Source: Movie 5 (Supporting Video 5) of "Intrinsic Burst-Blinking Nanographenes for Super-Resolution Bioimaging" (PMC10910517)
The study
The authors synthesise nanographene dyes, large aromatic molecules carrying hydrophilic side chains, and test them as fluorophores for single-molecule localization microscopy (SMLM). In SMLM, many raw camera frames are recorded and single emitters are located in them to build a super-resolved image.

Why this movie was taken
It is one of a series filming the same kind of sample in air and in solutions from pH 1 to pH 13; this one is labelled pH 7. The sample is amyloid fibrils (aggregates of the peptide Aβ1–42), with no cells present. The fibrils carry the dye DBOV-OTEG, attached by physisorption. The single greyscale panel appears to be the raw fluorescence recording, where bright signal reports dye emission; it is not a reconstructed image. The printed clock runs from 0.00 to 5.00 s over 101 frames, about 50 ms per frame. Scale bar 2 µm.

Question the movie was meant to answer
How does the fluorescence of the dye on amyloid fibrils behave over time in pH 7 solution, and where in the field does signal appear?

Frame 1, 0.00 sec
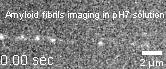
The filmed system is a set of Aβ1–42 fibrils carrying the nanographene DBOV-OTEG. In other work, amyloid fibrils are built from peptides stacked into cross-β sheets, about 10 nm wide and often micrometres long. The dye is held by physisorption, probably through contacts between its flat aromatic core and hydrophobic patches or grooves on the fibril, while its hydrophilic chains keep it compatible with water. Nanographenes of this family are known to blink without additives (PMC8283754), switching between emitting and dark states. If only a few dyes emit at once, each can be located separately and the fibril mapped from many frames. The recording asks whether the dye keeps switching in neutral water, and whether its emission stays on the fibril.

At this first moment only a few dye sites emit clearly. Four bright spots, roughly 1.5–2 µm apart, and a fifth nearly 5 µm further on lie along a shallow line, with a weaker signal beyond. The first spot sits at the edge of the field, so this near end need not be the fibril's tip. Between the first four spots, and for about 1.5 µm past the fourth, the line glows faintly, so that part is probably labelled by more dyes than the bright ones. The stretch before the fifth spot shows no signal, so the line could be one long fibril or several end to end. Each spot is blurred by diffraction and could be one molecule or several. A single frame cannot yet show blinking.

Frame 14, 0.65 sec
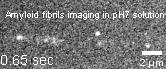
The dye is switching on and off while the fibril stays put. The fifth site gives the clearest case: it shines to 0.50 s, is dark at 0.55–0.60 s and is back at 0.65 s within about 0.02 µm of its earlier place. Such a return fits one bound dye blinking, although another dye landing in the same pocket could look alike. The near-end emitter shines to 0.25 s and is gone by 0.35 s, dark or bleached. About 2 µm along, one emitter fades by 0.30 s and another, about 0.25 µm nearer the near end, brightens strongly by 0.65 s, so there two dyes share one blurred spot. Near the far end, a site flares at 0.15–0.20 s, dips, glows weakly and is bright again at 0.65 s.

From 0.20 to 0.35 s a dye lights up in the gap before the fifth spot, so part of that stretch is labelled, which supports one long fibril or several end to end. Emission is not confined to this line: one spot about 1.2 µm off it appears from 0.05 to 0.15 s, and another, about 0.9 µm off it in mid-field, brightens from 0.45 s and persists. These could be dye on another fibril or stuck to the glass.

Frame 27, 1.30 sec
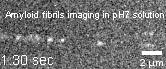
Different dyes are taking turns emitting along the same line, so the fibril is revealed piecemeal while staying still. Two emitters about 0.75 µm apart, around 3 µm beyond the bright near-end one, fade by 0.85 and 1.00 s. Nearer, one site lights at 0.85 s, where a spot shone at 0.00 s, and a second about 0.6 µm away by 0.95 s; both are faint by 1.30 s. Two more shine further along, from 1.00 and 1.20 s. Such on-times of a few hundred milliseconds fit bound dyes leaving and re-entering dark states, as relatives of this dye do in water and in air (PMC8283754), though fresh dye landing from solution could also light new sites.

The off-line mid-field emitter switches off within one frame at 0.90 s, and an emitter on the line about 1 µm away brightens at 1.00 s. Both places were lit together at 0.70–0.80 s, so this is not one dye hopping across. The on-line light returns about 0.06 µm from the fifth site's earlier place, so it may come from a neighbouring dye. The far-end site glows weakly throughout and flares at 1.05 s.

The fibril's average emission is about a quarter higher than in the first 0.65 s, so it shows no decline yet, although the diffuse haze across the field has begun to dim. That haze is probably out-of-focus or unbound dye, or other background, going dark.

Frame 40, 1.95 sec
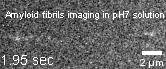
Dye emission on the fibril falls into a lull as the sites that were shining switch off at different moments. The fifth site is dark by 1.35 s, while the near-end emitter shines from 1.35 to 1.45 s, within about 0.02 µm of where it was lit at the start, and is gone by 1.50 s. Its return after a second of darkness favours a dye that stayed bound. The two neighbours about 1.3 µm apart then drop out separately, one by 1.55 s and the other by 1.65 s, with only a weak glow near the latter at 1.85–1.90 s. Another site, lit from 0.85 to 1.25 s, shines again from 1.45 to 1.75 s. The longest-lasting near-end emitter peaks at 1.70 s, then dims to a weak glow. This staggered loss fits independent dyes entering dark states, although some could have bleached or detached.

At the far end, where the line's course continues, one site flares at 1.45 and 1.55 s and another, about 1 µm away, at 1.70 s. Off the line, the spot about 1.2 µm away seen at the start is lit again, in the same place, from 1.40 to 1.55 s. Near the far end, a pair also lies off the line and still glows weakly at 1.95 s, probably dye on another fibril or on the glass.

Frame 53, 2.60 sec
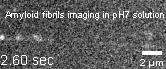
The lull ends as dyes at the near end of the fibril start emitting again, so the earlier losses there were not all permanent. Only a dim glow remains on the line through 2.30 s. At 2.35 s a dye about 1.9 µm beyond the glowing site switches on within one frame, close to where one shone to 1.75 s, and the glowing site itself brightens from 2.40 s. Both places are still lit at 2.60 s, when the near-end site joins them, within about 0.02 µm of its two earlier episodes. Recovery at such fixed places fits bound dye leaving dark states; fresh dye would have to bind the same pocket each time. The second site splits into two peaks about 0.5 µm apart at 2.60 s, so probably two dyes now emit there.

The recovery is partial. Averaged over this interval, the line is only about half as bright as at its peak around 1 s, and no mid-line site stands out, so many dyes there may be in long dark states, bleached or lost. Off the line, the far-end pair fades until one steady dim member is left, while a dim site nearly 3 µm from the near end glows throughout, brightest at 2.15 s, probably dye held on another fibril or the glass.

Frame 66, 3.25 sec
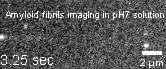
Emission moves away from the near-end stretch of the fibril as dyes there go dark one by one and others light elsewhere. The broad third site fades and is lost by 2.90 s, and the second glows to 3.20 s and drops out within one frame at 3.25 s. The near-end emitter stays lit throughout and is brightest at 3.25 s, about a third above its earlier level, so not every dye is brief and a second one may have joined it.

Near the far end, a site that appears to lie on the fibril line flares at 3.05 s, is faint at 3.15 s, and shines again at the same place at 3.25 s. Such a rapid return favours a bound dye blinking over bleaching and replacement.

Off the line, a dye about 1.2 µm away switches on by 2.85 s and stays lit to 3.25 s, within about 0.02 µm of where it was seen at 0.05–0.15 s and 1.40–1.55 s. A mid-field one flares at 3.05–3.10 s, again in the very place lit from 0.45 to 0.85 s, and is gone by 3.25 s. The dim dye nearly 3 µm off goes out in one frame at 3.05 s, as a single molecule would. The far-end pair, about 0.5 µm apart, returns at 2.70 s, then loses one member. These dyes probably sit on other fibrils or the glass, so not all emission maps this fibril.

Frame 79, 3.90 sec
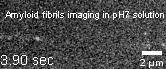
Emission passes from the near end of the fibril to sites further along, as that long-lived emitter finally switches off. It shines strongly to 3.60 s, steps down by about a quarter at 3.65 s, holds that level to 3.85 s and is almost gone at 3.90 s, after about 1.3 s of emission. The two steps fit two dyes in one blurred spot, or one dye with two brightness states. An emitter about 3.5 µm along the line appears by 3.80 s, while the near-end one still shines, so this is not one dye moving. Whether the near-end dye is dark, bleached or detached is still open.

Between them, a bright flash lights the line for one frame at 3.40 s, about 2.4 µm from the near end. Mid-line, a site that shone from 1.20 to 1.60 s flares again at 3.60 s, within about 0.04 µm, and is gone by 3.70 s, when a fainter one shows further on. The stretch that looked dark therefore still carries active dye, though brief binding from solution could also explain the single flashes. The far-end site drops to weak, intermittent glow.

Off the line, the dye about 1.2 µm away vanishes at 3.30 s, returns to the same place at 3.50 s and is lost again by 3.90 s. Dye off this line therefore seems to blink too, so blinking alone does not identify the fibril.

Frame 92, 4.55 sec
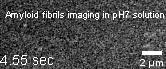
The fibril emits one more short run of signals and then falls into a second lull. The emitter about 3.5 µm along brightens by 4.00 s, when a neighbour about 1.1 µm nearer the near end flares where the flash at 3.40 s appeared, and is lost by 4.05 s. The main site is elongated, so probably two dyes too close to resolve. As it fades at 4.20 s, another emitter appears about 1 µm further along, shines to 4.35 s and is gone by 4.40 s. With both faintly visible together, separate dyes taking turns fits better than one dye sliding. By 4.55 s no site on the line stands out. Fewer dyes may be emitting by chance, or long dark states or bleaching may be accumulating.

Off the line, the mid-field dye lights from 4.25 to 4.35 s, its third episode within about 0.02 µm. A second emitter, 2.6 µm beyond it, shines at 4.15 s and returns very brightly to the same place at 4.45 s, fading by 4.55 s. These two and the far-end off-line pair fall on a straight row of their own, about 0.9 µm from the first line in mid-field and 1.2 µm near the far end. Dye on glass would scatter, so the row is probably a second fibril. Weaker spots on either side of the near-end half lie off both rows and may be on the glass or on other fibrils.

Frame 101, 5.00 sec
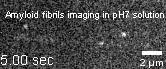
Dyes on the fibril begin to emit again, so the second lull did not mean that all of them had bleached. First comes only a broad, weak glow about 3.5–4 µm from the near end at 4.65–4.70 s, gone by 4.80 s, perhaps several dim dyes. A mid-line dye is then faint at 4.85 s, bright at 4.90 s and dark by 5.00 s, within about 0.05 µm of the dye seen there at 0.20–0.35 s. At 5.00 s another shines about 3 µm further along; it lies 0.1–0.2 µm from the emitters that lit the fifth site earlier, so it is probably a different dye.

Much of the emission lies off the line. One dye nearly 4 µm away flares at 4.70 s and lingers in place to 4.85 s. The emitter seen on the second row at 4.15 and 4.45 s lights again, in place, at 5.00 s. The near-end off-line spot is lost after 4.55 s and is back by 4.90 s within about 0.02 µm of all its earlier episodes, which fits one bound dye blinking.

The dye thus keeps switching at pH 7 for all 5 s, but the line is now about half as bright on average as at the start and 40% of its peak, and the near-end site has stayed dark since 3.95 s. Bleaching could cause this, or long dark states: a related nanographene is gradually pushed by excitation light into a non-emitting form that can recover (PMC11794581).

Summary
Aβ1–42 fibrils hold DBOV-OTEG by physisorption, and each adsorbed dye can report the fibril's position while it emits. Dyes of this family are known to blink, so different dyes light the structure at different times. At 0.00 s, five sites lay along a shallow line, with a faint continuous glow joining the first four, probably one long fibril or several end to end. Single sites went dark and returned in place, such as the fifth site at 0.55–0.65 s. Emission on the line peaked around 1 s, then sites dropped out separately, leaving a lull from about 1.95 to 2.30 s. Near-end dyes resumed at 2.35–2.60 s, and one site shone for about 1.3 s before it was lost at 3.90 s. After a second lull at 4.55 s, single sites lit at 4.90 and 5.00 s. The line stayed still, while its average emission fell to about half its starting level. Off-line dyes also switched, and those in the far half lie on a second straight row.

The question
The movie answers this largely. At pH 7 the dye emits intermittently, for one frame to over a second, from a few separate sites at a time. Signal falls mainly along one stationary line, most clearly from 0 to 1.75 s. It also falls on a second row about 1 µm away in the far half (0.50, 3.05, 4.45 and 5.00 s), and at a few scattered spots. About 2 µm of the line, before the fifth site, shows almost no signal, so it is unlabelled or a real break. Repeated returns within 0.02 µm favour bound dyes blinking over random landing from solution. The companion movie in air agrees: there, with no liquid to supply dye, sites also go dark and return in place. The frames cannot exclude rebinding to one pocket, confirm that off-line dye is on fibrils, or show a pH effect from one field per condition.

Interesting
First, some places are reused very precisely. The near-end site is lit at 0.00–0.30, 1.35–1.45 and 2.60–3.85 s, and an off-line site in at least five episodes, each within about 0.02 µm. One surviving dye or one preferred pocket would both do this; the recurrence is certain, its cause is not. Washing out free dye and repeating the recording would help.

Second, the line's emission averages 35 units above background in the first 0.65 s, 45 in the next, and 18 in the last 0.45 s, while the haze over the whole field dims steadily. Dyes may be bleaching or accumulating in long dark states; a related nanographene enters a recoverable non-emitting form under excitation (PMC11794581). In the pH 5 companion the haze dims too, yet as many bright sites shine at the end as at the start, so the loss here is not inevitable over 5 s. Longer records with a dark pause would test recovery.

Third, the second row is straight to about 0.03 µm and runs 0.9 to 1.2 µm from the first, diverging toward the far end. It shows no signal in the near half, so a second fibril is more likely than a fork. The pH 5 companion also shows two rows about 1 µm apart. Atomic force microscopy of the same field would decide.

